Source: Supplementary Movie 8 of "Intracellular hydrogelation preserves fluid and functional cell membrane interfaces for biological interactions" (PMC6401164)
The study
The authors let small PEG-diacrylate monomers into cells with one freeze–thaw cycle, wash away what is outside, and crosslink the monomers inside with UV light. The resulting "gelated" cells are no longer living. The authors test what properties and functions the cell surface has afterwards.

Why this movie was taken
It is part of the test of gelated dendritic cells as artificial antigen-presenting cells. Mouse JAWSII dendritic cells, pulsed with SIINFEKL peptide and gelated with 4 wt% PEG-DA, are stained with CellTracker Deep Red (red). Living CD8+ T cells from OT-I transgenic mice, whose receptor recognises this peptide, are labelled with CFSE (green) and added. Single panel: confocal fluorescence merged with bright-field (grey), one large red gelated cell in view with green T cells. The printed clock runs from 0.0 to 1050.2 min over 209 frames, about 5 min apart. Scale bar 5 µm.

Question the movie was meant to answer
How do the T cells behave around a gelated dendritic cell over time, and what contacts, if any, do they make with it?

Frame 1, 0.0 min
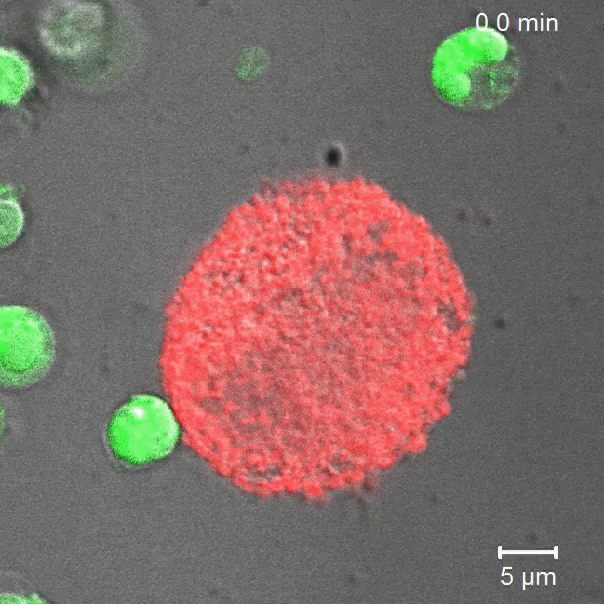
A living CD8+ T cell meets a dendritic cell whose interior has been turned into a PEG hydrogel, so the pair separates what the presenting surface supplies from what a living partner would supply. Normally, an OT-I T cell crawls over a dendritic cell and scans it. When its receptor finds SIINFEKL on the MHC class I molecule H-2Kb, calcium signalling and LFA-1 binding to ICAM-1 stop it, and it flattens into a synapse that can last for hours. The gelated cell cannot crawl, remodel its cortex or make new ligands, so any searching, shape change or pulling should come from the T cells, drift aside. The experiment asks whether the preserved peptide–MHC and adhesion proteins are enough to hold them.

At the start, the CellTracker-stained dendritic cell is about 27 µm across, with a finely knobbly edge that probably preserves membrane ruffles. One CFSE-labelled T cell, about 6 µm wide, already touches its flank, but it stays round with a narrow contact, which suggests it has settled there or only begun to adhere. The other T cells lie apart, mostly rounded and without an obvious leading edge. One has CFSE confined to a lobed crescent beside a dim compartment, possibly a sign of stress or death. A single frame cannot show whether the contact is specific.

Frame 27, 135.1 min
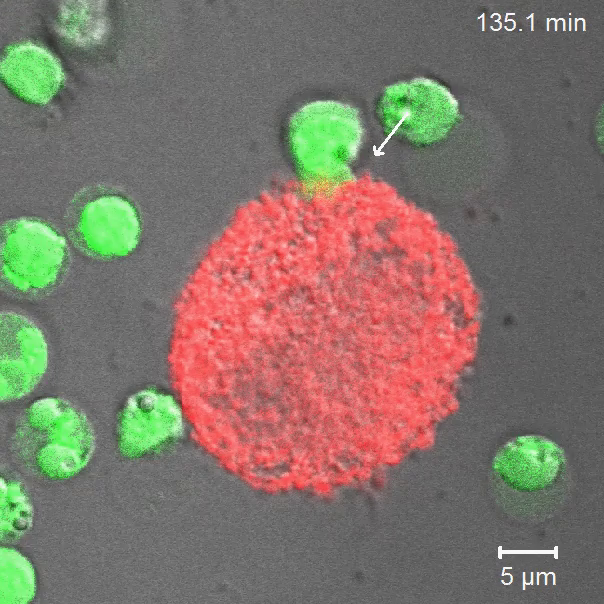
One living T cell has now captured the gelated dendritic cell and actively holds on, which suggests the preserved surface is sufficient for a durable contact. Two touching T cells reached the upper pole at 40 min, and by 45 min one T cell was attached there on a base about 5 µm wide. It spread to about 9 µm by 70 min, then its base narrowed and widened repeatedly between about 5 and 7.5 µm while its body rose into a cone at 90 min, folded out of focus and lengthened, ending rounded above a 4–5 µm neck. Such cycles above a held foot fit repeated actin protrusion and actomyosin contraction. SIINFEKL recognition and LFA-1 binding probably drive this, but nonspecific stickiness remains possible. The signal overlap shows a close or overlapping contact, not dye transfer.

The T cell on the flank never spread. At 40 min it put out a pale, CFSE-poor balloon that swelled to about its own size by 50 min and then faded, while the cell shrank to a vacuolated wedge and its contact fell from about 3.5 to 2 µm. Losing CFSE into a swelling membrane suggests it is dying. Several free cells also balloon with displaced CFSE. The gelated cell kept its knobbly outline, so the T cell did the work.

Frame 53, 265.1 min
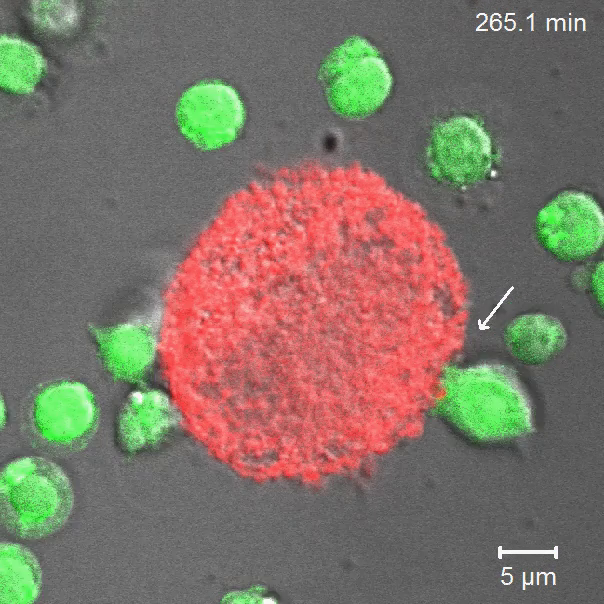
The T cells now show that their grip on the gelated cell is long but reversible, and that its surface can engage T cells at more than one site. The T cell at the upper pole stayed attached for about three hours in all. From 180 min its body repeatedly leaned away from a dimmer, flattened lobe on the surface; no second cell is left at release, so the lobe was probably its own foot. The base was still about 6 µm wide at 225 min but only 3 µm at 230 min, and by 235 min the cell had come free, its tail toward the old site. It then travelled around the cell, elongated and then rounder, and what is probably the same cell touches the flank beside the old T cell at 265 min. One T cell may therefore engage this surface serially.

A different T cell entered view as the first one left, and held the lower flank by a 4–5 µm neck from 240 min. By 265 min it had stretched into a teardrop. Its tapered end, probably a uropod, points away from the contact, so it looks polarised toward the dendritic cell.

The old flank T cell dims only at 265 min, when the newcomer presses beside it, so this is probably tilt rather than further decline. Peptide specificity remains untested.

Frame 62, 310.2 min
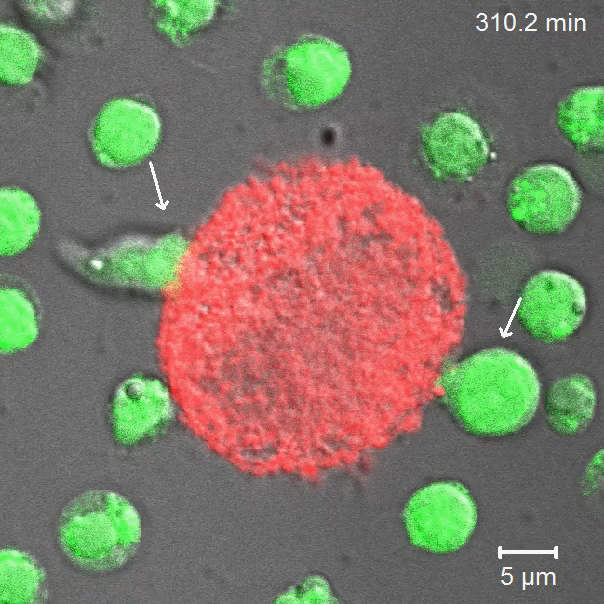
Two T cells now hold the gelated dendritic cell at opposite flanks, and they behave differently. On one flank, the tailed cell came about 4 µm off the surface at 270 min. Probably the same cell lay along the shoulder above at 275 min, then anchored between the two sites by 280 min. Its roughly 5 µm base has since stayed put while the body shortened, bent and stretched to about 11 µm, with a refractile granule carried toward the swinging tail. This probably reflects adhesion at the front with actomyosin contraction behind, in a cell that is still polarised.

The opposite T cell lost its uropod by 270 min and rounded up without letting go. Losing the tail fits a receptor-driven stop signal, but round, poorly motile cells could also stick nonspecifically. Its body, about 8 µm wide against 6 µm for many free cells, hints at activation growth.

The old flank T cell is upright and as bright as before the newcomer pressed on it, but it remains immobile and vacuolated.

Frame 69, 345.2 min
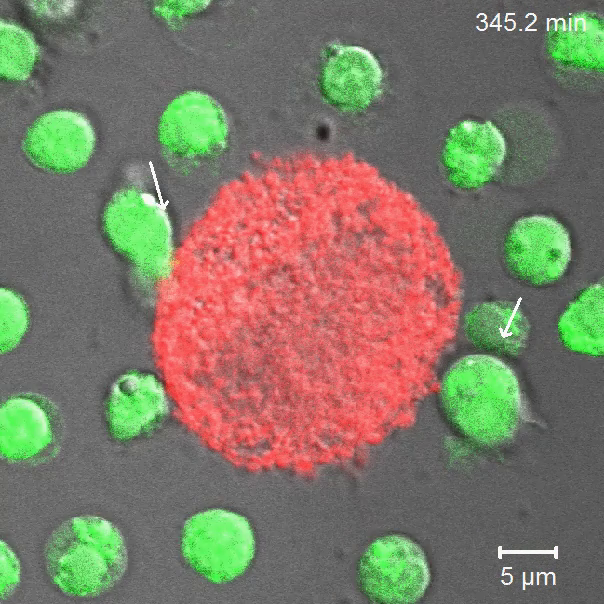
The two attached T cells keep hold of the gelated dendritic cell while continually reshaping, but their grips now diverge. One T cell pivots about a fixed foot: at 315 min only a patch about 3 µm wide stays in focus while its body lifts out of plane. It then broadens to about 7 µm against the surface, stretches into a dumbbell by 335 min and swings alongside the flank by 345 min. Adhesion probably holds the foot while actomyosin contraction moves the body, as if the cell were trying to crawl away. The gelated surface withstands this without visible deformation.

The opposite T cell keeps a neck 4–5 µm wide until 325 min, swings downward, then draws its body up to the flank by 335–340 min. Although its body is closer, its contact has shrunk to little more than 1 µm, so it has probably withdrawn its spread foot. CFSE-poor processes trail away at 335 and 345 min, so its earlier rounding was not a lasting stop signal. A dimmer cell that lay on its outer side until 325 min now sits between it and the gelated surface's upper flank, without a clear spread contact. The old flank cell stays inactive, showing that proximity alone does not produce this behaviour.

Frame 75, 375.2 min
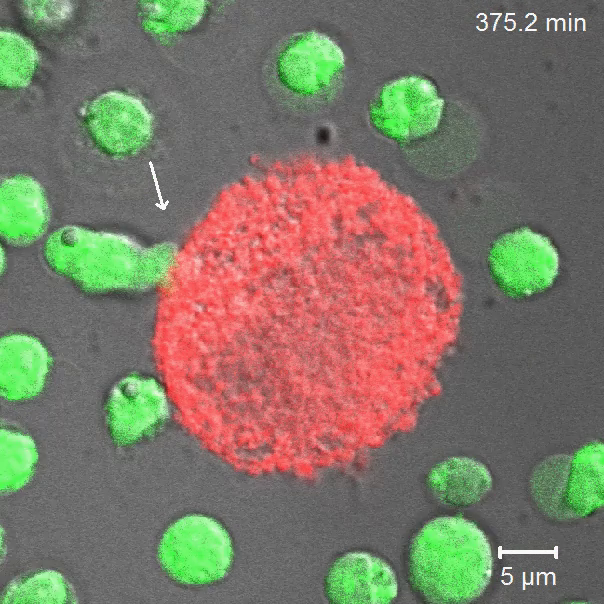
The two T cell contacts now take different courses: one releases while the other survives repeated swings of its cell body, so the gelated surface supports long but not permanent adhesion. The lower-flank T cell pulls into a teardrop with a tail pointing away at 360 min, rounds again, and still holds at 370 min. By 375 min it has gone, after at least two hours attached. A matching large, round cell lies about 14 µm away, still paired with the dim cell. The dim cell was therefore probably stuck to the T cell rather than to the gelated surface. Traction may have weakened the bond, but drift could have carried the pair off.

The other T cell keeps its foot on the same patch while its body leaves the focal plane, probably arches over the gelated cell at 360 min, then swings outward. By 375 min it is about 11 µm long, its vacuole at the far end. Contractility probably stretches it against persistent adhesion, and the gelated outline still does not yield.

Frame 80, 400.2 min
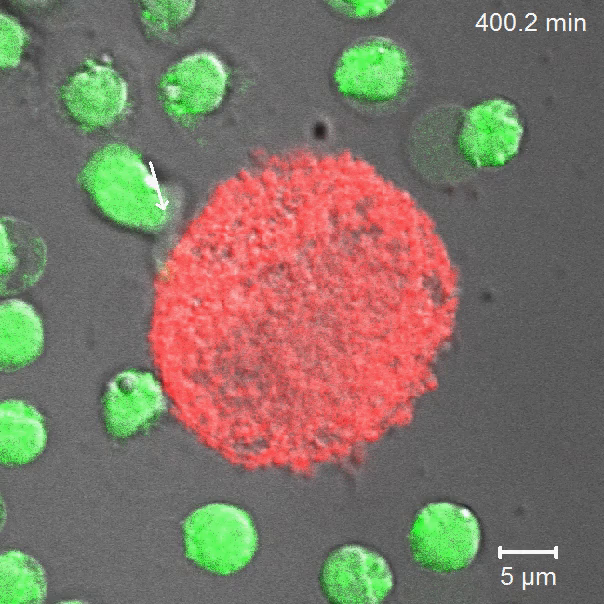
The remaining active T cell is still probing and pulling against its long-held foothold, which is sometimes hardly visible. With its foot fixed, it shortens and trails a thin, CFSE-poor process at 380 min, lifts its body out of focus at 385 min, then stretches outward to about 12 µm at 390 min, its vacuole again leading. By 395 min it has folded along the upper shoulder, where a second patch touches the surface roughly 8 µm from the foot. Such rapid reversals suggest a motile, contractile cell that adhesion restrains, rather than a stable, fully stopped synapse.

By 400 min its body, now a smooth oval, stands off the surface, and only a faint veil reaches back to a trace of CFSE at the old foot. Because this cell's parts move in and out of the optical section within one frame, the veil could be a thinning tether or a neck lying mostly out of plane after two hours' anchorage. Meanwhile, a free T cell travels about 25 µm past the opposite flank, staying round and not binding, so mere proximity does not ensure capture.

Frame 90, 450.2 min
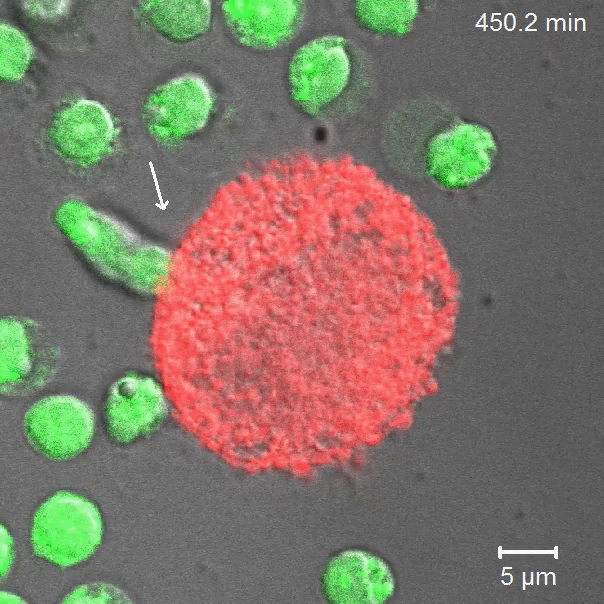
The T cell's foothold persists through every swing of its body, so this contact is durable even though the cell never settles. By 410 min CFSE-filled cytoplasm occupies the old foot over about 4–5 µm while the rest of the body rises out of focus, and at 415 min nearly the whole cell is out of plane.

The cell then swings up along the shoulder with a uropod-like knob trailing at 425 min, rounds above a narrow neck at 435 min, and extends outward again to about 12 µm by 450 min. Anchorage at roughly one patch has now lasted nearly three hours. Durable adhesion probably resists repeated actomyosin contraction, giving a tethered, motile cell rather than a rounded, arrested one. In earlier work on artificial stimulatory spots, naive CD8 T cells likewise kept moving yet stayed for more than three hours (PMC5775504), so lasting contact does not require a stopped synapse.

The gelated surface still does not yield. Free T cells pass nearby without attaching, and the old flank cell stays inactive, but peptide dependence remains untested.

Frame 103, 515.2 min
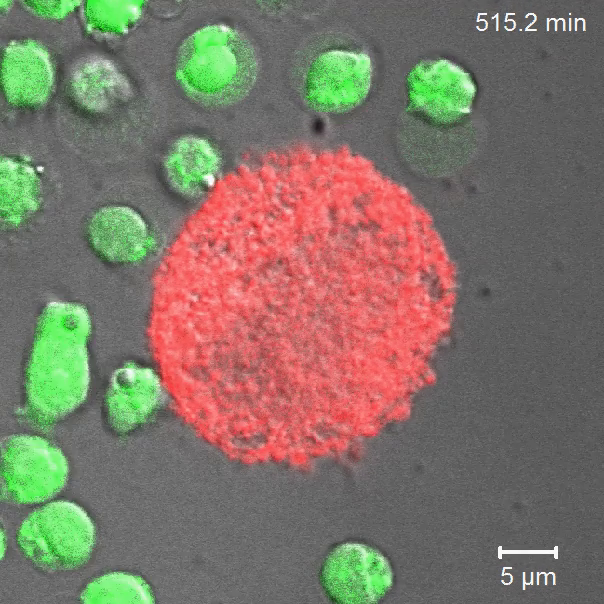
The T cell finally lets go, so even the most durable contact on the gelated surface is reversible, after about three hours. At 460 min its foot still grips the old patch while the body arches out of focus. By 470 min the whole cell lies in focus along the shoulder, about 10 µm long, with its vacuole at the lower end and no visible CFSE left at the patch. The clean release suggests adhesion bonds failed or were disassembled, not that the cell tore.

An elongated, vacuolated cell, probably the same one, lies several micrometres away at 485 min, nearly leaves view by 495 min, then re-enters and reaches about 11 µm long by 515 min. It therefore still looks polarised and alive, although neighbours drifting around it prevent calling its path directed crawling.

Two rounded T cells arrive at the upper flank, one seeming to touch through a refractile granule. Neither spreads, so these look like passive encounters so far.

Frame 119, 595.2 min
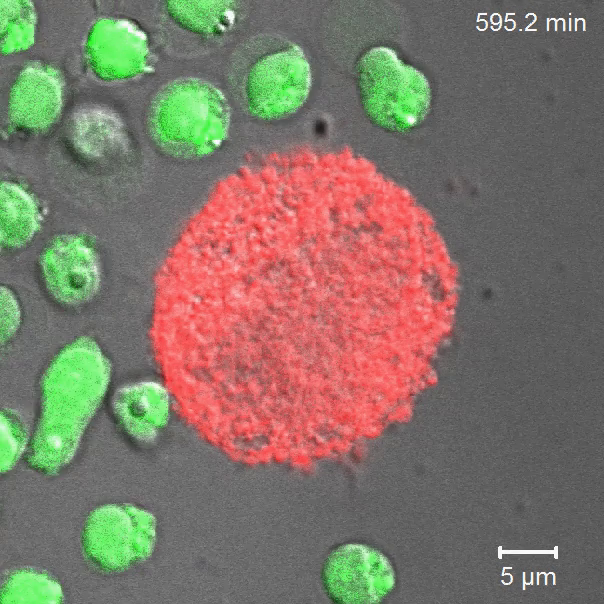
The large T cell, probably the released one, visits the surface of the gelated dendritic cell twice more without anchoring, so it stays motile but no longer holds on. At 520 min it lies briefly against the mid-flank, then retreats by 525 min, leaving a long CFSE-filled process pointing back. At 580 min a dumbbell-shaped T cell, probably the same one, stands beside the mid-flank with a blurred process toward the surface. At 585 min its broad body is within about 2 µm, and by 595 min it is off again, about 12 µm long and constricted.

The old flank T cell yields passively to these visits. It drops out of focus at 520 min and again at 585–590 min as the motile cell comes alongside, then returns to the same patch, having changed from a wedge to a lobed sphere by 525 min. It is therefore tethered but does not respond, which fits passive sticking better than a synapse.

The rounded T cell at the upper flank kept its granule against the gelated cell until about 570 min, lay about 5 µm off at 575 min, was back by 580–585 min and had left by 590 min. It never spread, so its adhesion was weak. Another, bearing a pale balloon, brushes the opposite flank at 560 min and drifts on.

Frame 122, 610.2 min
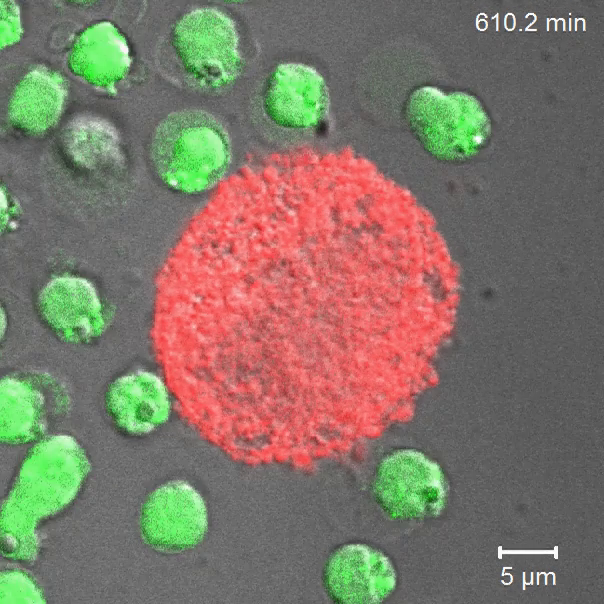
The large T cell beside the lower flank is repolarising without gripping the gelated dendritic cell, so its motility does not depend on being anchored there. From about 12 µm long, it contracts into a broad body with short processes at 600 min, becomes a wedge with its vacuole facing up at 605 min, and by 610 min has re-extended, its vacuole now in a narrow lower tail. This suggests that actin protrusion and actomyosin contraction are switching axis within minutes, though rolling could contribute.

The old flank T cell, upright again, rounds to about 5 µm and fills more evenly with CFSE, but its contact stays narrow, at about 2 µm.

At the upper flank, a T cell nears the surface as its CFSE condenses to one side of a pale balloon, which suggests swelling or damage rather than synapse formation. A round T cell appears off the opposite flank at 600 min, and probably the same cell lies close beneath by 605–610 min, without a visible spread contact.

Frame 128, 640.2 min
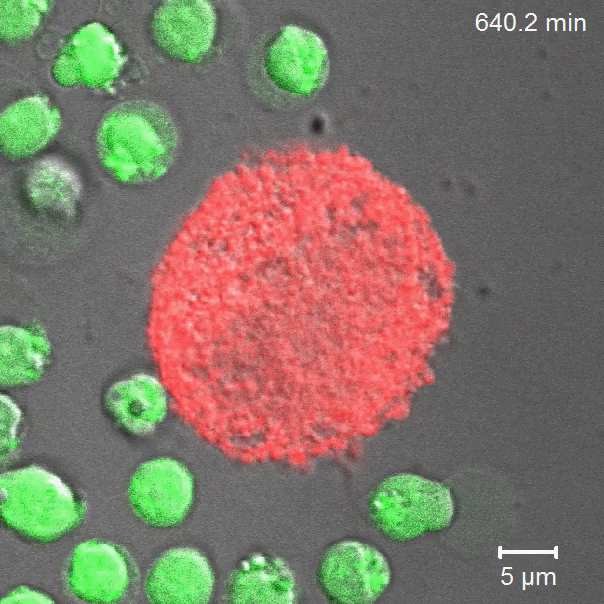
The living T cells brush past the gelated dendritic cell without any new capture, so its surface does not hold every cell that touches it. A T cell with a faint, out-of-focus balloon beside it rounds the opposite flank, coming within about 2 µm at 620 min and less than 1 µm at 625 min, then leaves and reaches the underside by 640 min. The round cell already there moves ahead in the same direction, so shared fluid drift probably carries both.

The T cell at the upper pole touches the surface at 615 min and meets it again by 635 min, but does not spread and is about 4 µm away by 640 min. The ballooned cell also leaves the upper flank, so neither had a firm bond.

The large T cell still reshapes off the surface: it lifts mostly out of focus at 620 min, returns with a narrow tail, then shortens into a broad oval by 635–640 min, which probably reflects continuing actomyosin activity. Only the vacuolated old flank cell keeps its narrow, unspread contact.

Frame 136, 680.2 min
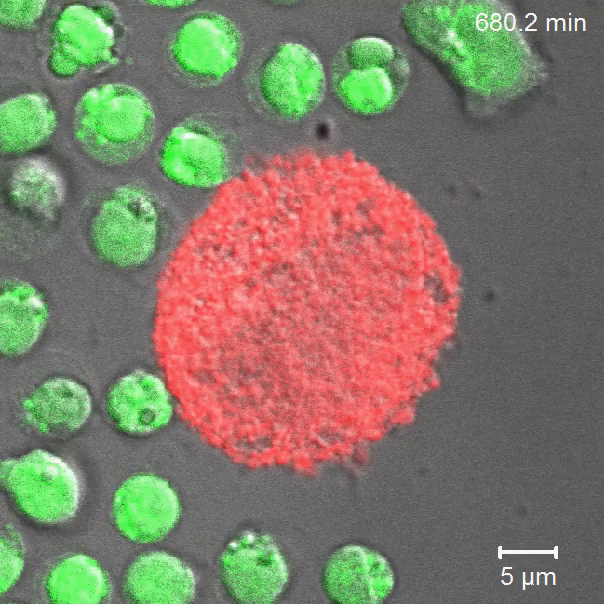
The gelated dendritic cell draws more passing contacts at its upper surface but still no clear new synapse. An irregular T cell reaches the upper pole at 660 min, the closest cell has a gap by 665 min, and another lies against the pole at 675 min. By 680 min a T cell with CFSE massed inside a pale halo touches the upper shoulder. It has not visibly flattened, so this could be early adhesion or a collision in a crowded stream.

Meanwhile, a bright round T cell passes the opposite flank at 665 min. Probably the same cell is some 34 µm farther along at 675 min, still round, which favours drift over crawling.

The large T cell probably keeps cycling its actomyosin cortex: broad and cornered at 645 min, it extends a vacuole-bearing lobe at 665 min and widens again by 680 min, still unanchored. The multivacuolated old flank cell keeps its narrow contact. A broad, diffuse CFSE mass entering beyond the upper pole may be a flattened cell or several overlapping ones.

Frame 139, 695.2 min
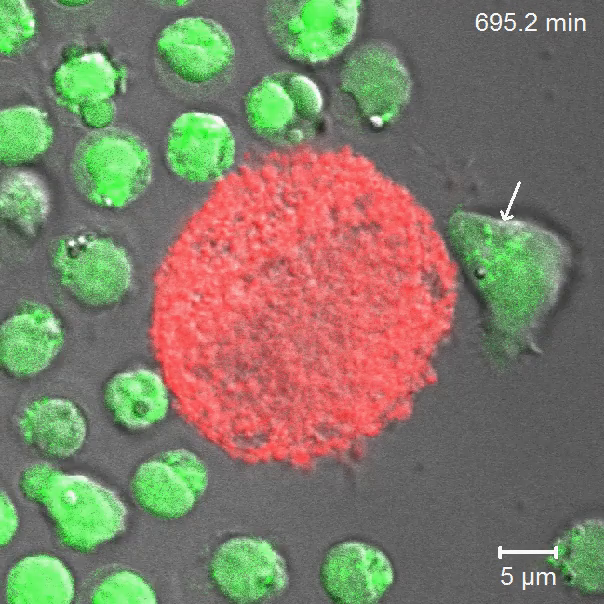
A large, spread, motile cell has now reached the flank of the gelated dendritic cell that had been bare, and it engages by changing shape rather than bumping past. The diffuse CFSE mass at 680 min was therefore one flattened cell. It has thin lamellae at 685 min, reaches the surface with a pointed tip at 690 min, and by 695 min has turned and broadened, laying about 5 µm of its edge beside the surface while ragged processes trail behind. It moves up to about 11 µm per frame, in the direction free cells drift past this flank, so its speed alone does not show crawling; its changing outline does imply actin-driven protrusion. Stable binding is unproven.

At about 13 µm long it dwarfs the round T cells. It could be an activated, spread T cell or a CFSE-labelled myeloid contaminant; thinness may explain its dim CFSE.

The T cell on the upper shoulder stays close but rounded, so it looks lightly attached. Near the lower flank, the large free T cell pinches out a CFSE-filled bulb by 690 min, probably a uropod. The old flank cell is unchanged.

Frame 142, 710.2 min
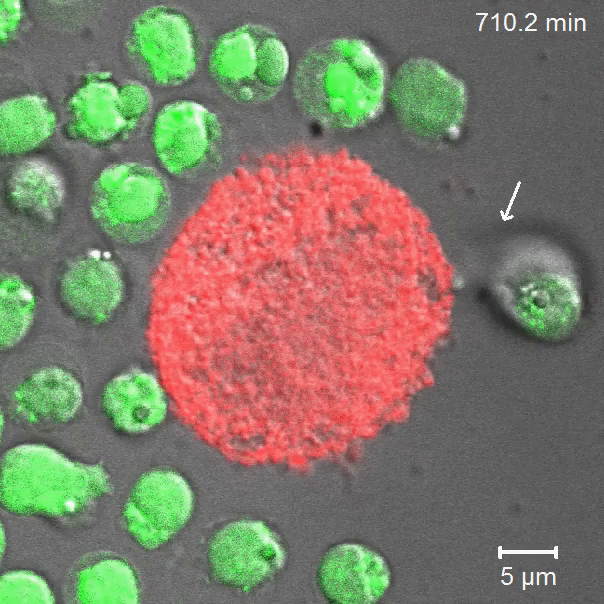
The spread cell engages the gelated dendritic cell in three dimensions, climbing against its flank and then partly withdrawing, so this looks like active exploration rather than a settled synapse. By 700 min its body has left the optical section, taking its CFSE signal with it, and a bright-field blur overlaps the gelated edge; by 705 min that blur has shifted up the flank. At 710 min what is probably the same cell has contracted to a vacuolated body about 8 µm wide, roughly 3–4 µm off the surface and still partly out of focus. A faint speck left on the flank could be the end of a thin tether, but no continuous link is visible. Its compact size makes an activated T cell more plausible than I allowed, without excluding a myeloid cell.

The upper-shoulder T cell separates, confirming weak contact. The large free T cell stretches, lifts a lobe out of plane, then regrows a tail on its opposite side, so it keeps repolarising unanchored. The old flank cell is unchanged.

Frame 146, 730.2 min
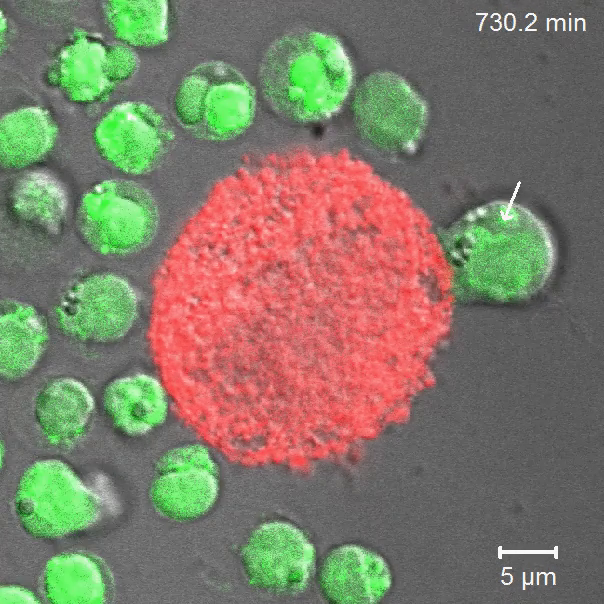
The large, motile cell returns to the gelated dendritic cell and now spreads against it, so its withdrawal at 710 min was only temporary. It arches over the flank out of focus at 715 min. By 720 min a granular end touches the surface while the rest of the body trails out of plane, and by 725 min the cell has climbed roughly 7 µm up the flank, trailing a thin process that is probably a retraction fibre. It then rounds to about 9 µm, with a base some 6 µm wide against the surface and vesicles gathered beside it. Actin-driven spreading and then actomyosin rounding would explain this, and the vesicles may reflect polarisation toward a young synapse. Its rounded form favours an activated T cell, though adhesion of a myeloid cell is not excluded.

At the lower flank, another T cell turns its ruffled cap toward the gelated surface and comes within about 1 µm, without clear binding. The large free T cell keeps reshaping, reaching a dumbbell at 725 min, while the cells above the pole drift past together.

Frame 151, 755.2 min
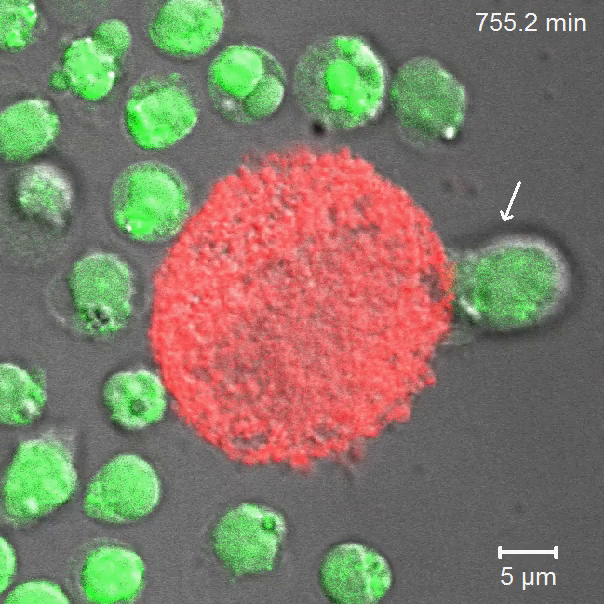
The T cell newly attached to the gelated dendritic cell keeps its hold for a further 25 minutes, but it pulls and pivots like a motile cell rather than settling into a stopped synapse. It presses a broad base to the surface at 735 min, swings its body downward by 740 min, broadens again, then draws its CFSE-rich body outward by 755 min. A fainter neck and fine processes still bridge to the flank, probably lamellae or retraction fibres left by actomyosin contraction against adhesion. Its vesicles lie at the far side by 735 min and along the upper edge by 740–750 min, which weakens my suggestion of stable polarisation toward a young synapse.

The T cell with the ruffled cap rounds smoothly by 740 min and is several micrometres away by 755 min, so it never bound. The large free T cell keeps reshaping. At the upper flank, a round, haloed T cell comes up to the surface without spreading, while its neighbours shift together, suggesting drift. The old flank cell is unchanged.

